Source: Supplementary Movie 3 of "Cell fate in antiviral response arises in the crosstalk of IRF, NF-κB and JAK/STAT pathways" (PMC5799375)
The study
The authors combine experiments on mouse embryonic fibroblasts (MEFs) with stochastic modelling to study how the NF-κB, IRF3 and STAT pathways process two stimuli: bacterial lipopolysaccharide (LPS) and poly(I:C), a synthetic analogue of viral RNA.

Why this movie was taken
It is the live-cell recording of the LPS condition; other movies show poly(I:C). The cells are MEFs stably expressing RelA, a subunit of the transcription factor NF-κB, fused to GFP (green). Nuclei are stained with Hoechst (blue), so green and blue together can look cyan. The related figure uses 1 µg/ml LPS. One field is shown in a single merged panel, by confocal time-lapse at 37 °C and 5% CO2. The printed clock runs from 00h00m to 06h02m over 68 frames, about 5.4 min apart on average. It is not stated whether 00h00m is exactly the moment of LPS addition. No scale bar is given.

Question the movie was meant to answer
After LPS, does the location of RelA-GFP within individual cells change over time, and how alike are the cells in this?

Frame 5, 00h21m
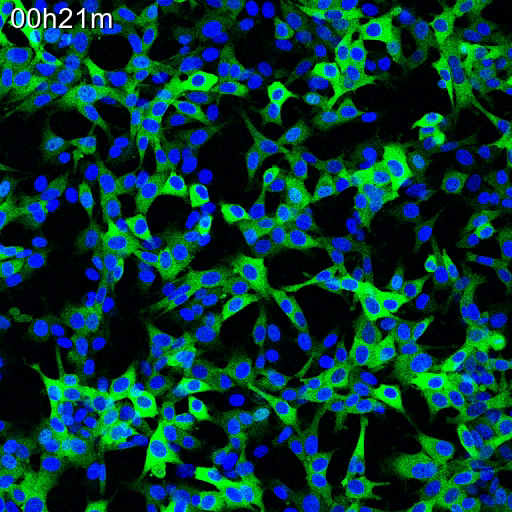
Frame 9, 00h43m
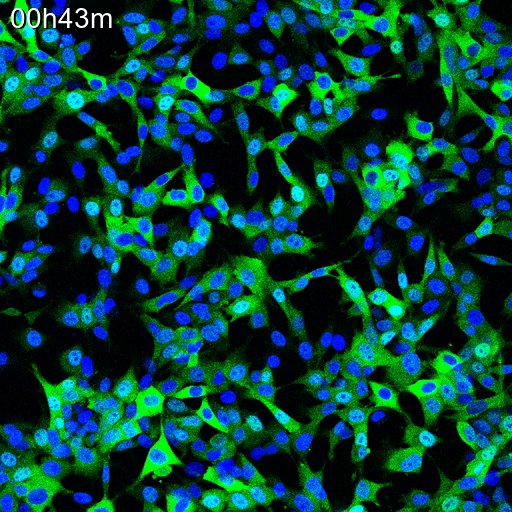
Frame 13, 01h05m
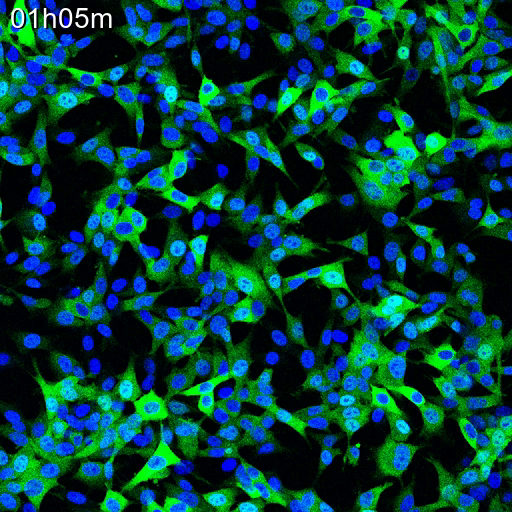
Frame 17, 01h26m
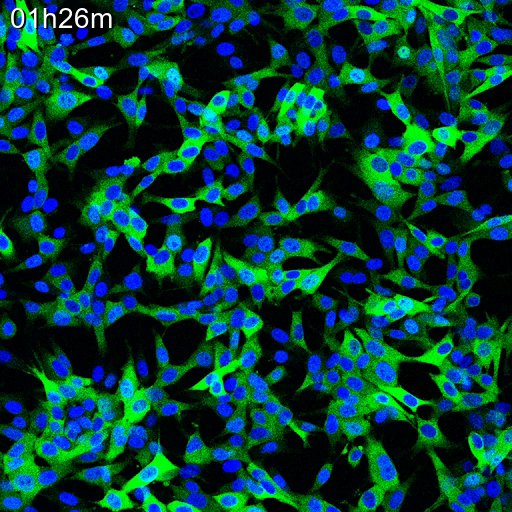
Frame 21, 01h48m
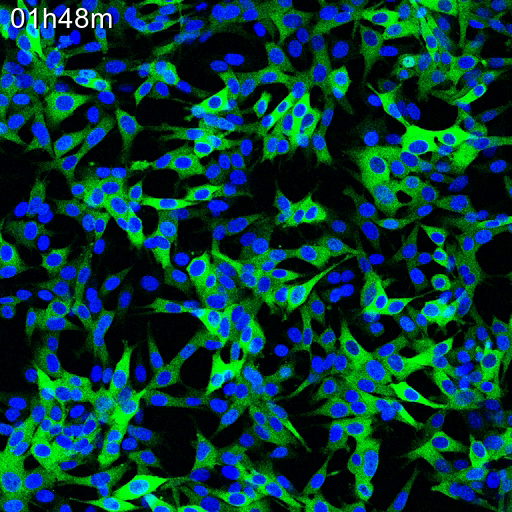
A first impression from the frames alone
The brightest reporter cells often keep excluding RelA while dimmer neighbours import it. Seen: at the peak (about 00h43m-00h54m) several of the brightest cells have dark nuclei beside dim cells with RelA-rich nuclei. My earlier scoring found strongly nuclear RelA less often in the brightest third than in the others. Established: RelA induces IκBα, and surplus inhibitor can buffer RelA. Inference: overexpressed RelA-GFP may raise IκBα or saturate the IKK-releasable pool, so the reporter would alter the response it measures. Some of the cell-to-cell variability would then be a dose effect. An import of similar absolute size would also look smaller as a ratio in a bright cell.

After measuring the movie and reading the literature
Bright cells look less responsive; mostly a sorting effect
In this one movie, cells with the brightest cytoplasm at the peak of the LPS response do have the emptiest nuclei, but when 188 cells were ranked by brightness before the response no graded link was found, so most of the pattern is explained by non-responding cells staying bright; a weaker response in the very brightest tenth (12 to 19 cells) remains undecided.

Three needed tests could not be run: IkBa and IKK were not imaged, there is no second LPS movie, and the display is clipped. The forward test in the poly(I:C) movies was inconclusive (n=68 and 15). What follows is one field.

After LPS, RelA-GFP enters nuclei in one wave: median nuclear/cytoplasmic ratio rises from 0.34 to 0.87 by about 54 min and falls to 0.42 by 2h10. The first reader saw the brightest cells keep dark nuclei. That is visible: at the peak, ranked by cytoplasm, 52%, 38% and 22% of the dim, middle and bright thirds have strongly nuclear RelA (387 cells).

But cytoplasmic brightness at the peak is an outcome. A cell that imports RelA empties its cytoplasm: strong responders kept 0.70 of their starting signal, weak ones 0.97. Ranked instead by brightness before the response, 188 tracked cells show no graded link: rho -0.02 (-0.15 to 0.11); nuclei stay dark in 11 of 62 in the brightest third and 26 of 126 others. Peak nuclear RelA rises in proportion to starting level (slope 1.00±0.08), although median rings give lower slopes and are already biased at rest. Shuffling response against dose, with RelA conserved, predicts the false correlation, -0.27, that is observed. The test would see an added exponent of -0.3, not -0.2.

Evidence the other way is concentrated at the bright end. Strong import occurred in 6 of 19 brightest starters versus 68 of 169 in all tracks, 2 of 12 versus 43 of 104 in geometry-clean tracks, and 1 of 11 versus 41 of 92 under the strictest filter (uncorrected p=0.015). Corrected for cut-off choice, the ratio gives p 0.11-0.47 in 12 variants; nuclear fold falls to 0.02-0.04 in 3 of 12. One timing measure had bright cells later (p=0.008), another did not. These bright cells are clipped and some rounded early, and others as bright import fully. A ceiling at extreme expression is possible, not shown.

The paper text and Fig. 2 do not treat reporter dose. Its live traces are nuclear GFP over Hoechst, uncorrected; an equivalent here follows starting brightness (rho 0.70), so trace heights in Fig. 2e may partly reflect reporter level (inference). PMC10203502 already reports translocation amplitude only weakly related to p65 level.

Conclusion: the sight is real; a graded dose effect is not supported; selection explains most of it.

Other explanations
1. Real buffering or a limited releasable pool only at very high RelA-GFP. For: top-tenth 2/12 vs 43/104, visible excluders, and clipping understates their cytoplasm so the true N/C is lower still. Against: no graded trend; equally bright cells 133 and 191 reach 1.22 and 1.31; corrected N/C p 0.11-0.47. Mechanism untested (no IkBa or IKK signal). About 0.2 that it contributes.
2. Bright cells are thick, rounded or retracted. For: resting N/C of the top tenth is raised (0.42 vs 0.32) and some re-spread over f1-3. Against: nuclear area and Hoechst do not predict N/C; thickness itself was not measured. About 0.4 as part of the tail.
3. Display saturation. Ring pixels of the top tenth are 27% clipped; this raises N/C in bright cells, so it hides rather than makes an effect. Unsaturated cells: n=137, rho 0.12, p=0.16, but this subset lacks the tail. Below 0.05 as cause.
4. Ring spill between neighbours. It can make either sign; baseline-corrected and nuclear-only measures agree. About 0.1.
5. Delayed import in bright cells. rho 0.22 p=0.008 in one version, 0.16 and 0.09, not significant, in another. Not established, about 0.1.

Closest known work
Nearest: PMC10203502 (opened): SK-N-AS cells with IkBa-eGFP BAC plus lentiviral p65-mCherry, TNFa. Text says p65-mCherry translocation amplitude was only weakly related to protein expression level (their Supplementary Figs S3C, D, not opened) and p65 co-overexpression raises IkBa-eGFP. Same: weak or no link of translocation to reporter level. Differs: TNFa, human cells, IkBa overexpression. Left as new: only this LPS/MEF instance and the demonstration that peak-time ranking creates the false link here.
PMC2848210 (opened): p65-GFP clones; says varied expression does not necessarily explain single-cell discrepancies. Oscillations, not dose regression.
PMC2747007 (opened): GFP-p65 knock-in MEFs chosen to avoid over-expression; no per-cell dose regression in passages read.
PMC3536753 (opened): p65-dsRed cells, LPS; normalises nuclear change by cytoplasm BEFORE stimulation, avoiding this sorting error.
PMC11524587 (opened): endogenous RELA-GFP, TNFa; heterogeneity tied to actin.
Searches in checks gave nothing closer. Lee et al. 2014, cited in PMC10203502, was not found and is a lead only.

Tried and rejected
Same-frame cytoplasm ranking (biased). Median and low-percentile rings (already sloped at rest). Isolated cells (rho -0.13, n=105; clean -0.02, n=93), uniform rings (-0.04, n=96), floor subtraction 5-15 (0.08-0.10). Instrumental slopes: upper-percentile rings Np 0.98-1.02 vs Cp 0.97-1.06, but median rings 0.60-0.77 vs 0.83-0.95, against proportionality. Area and Hoechst covariates (no effect). Tracking loss: start level 134 tracked, 130 lost, but only 193 of 387 starting nuclei were followed to f14. Identity swaps occur (e.g. 112); geometry filter n=116 gives rho -0.03. The whole-frame shift check returned 0 for every pair and was not validated on a known shift, so cells were tracked instead. No computed repeated-frame check.

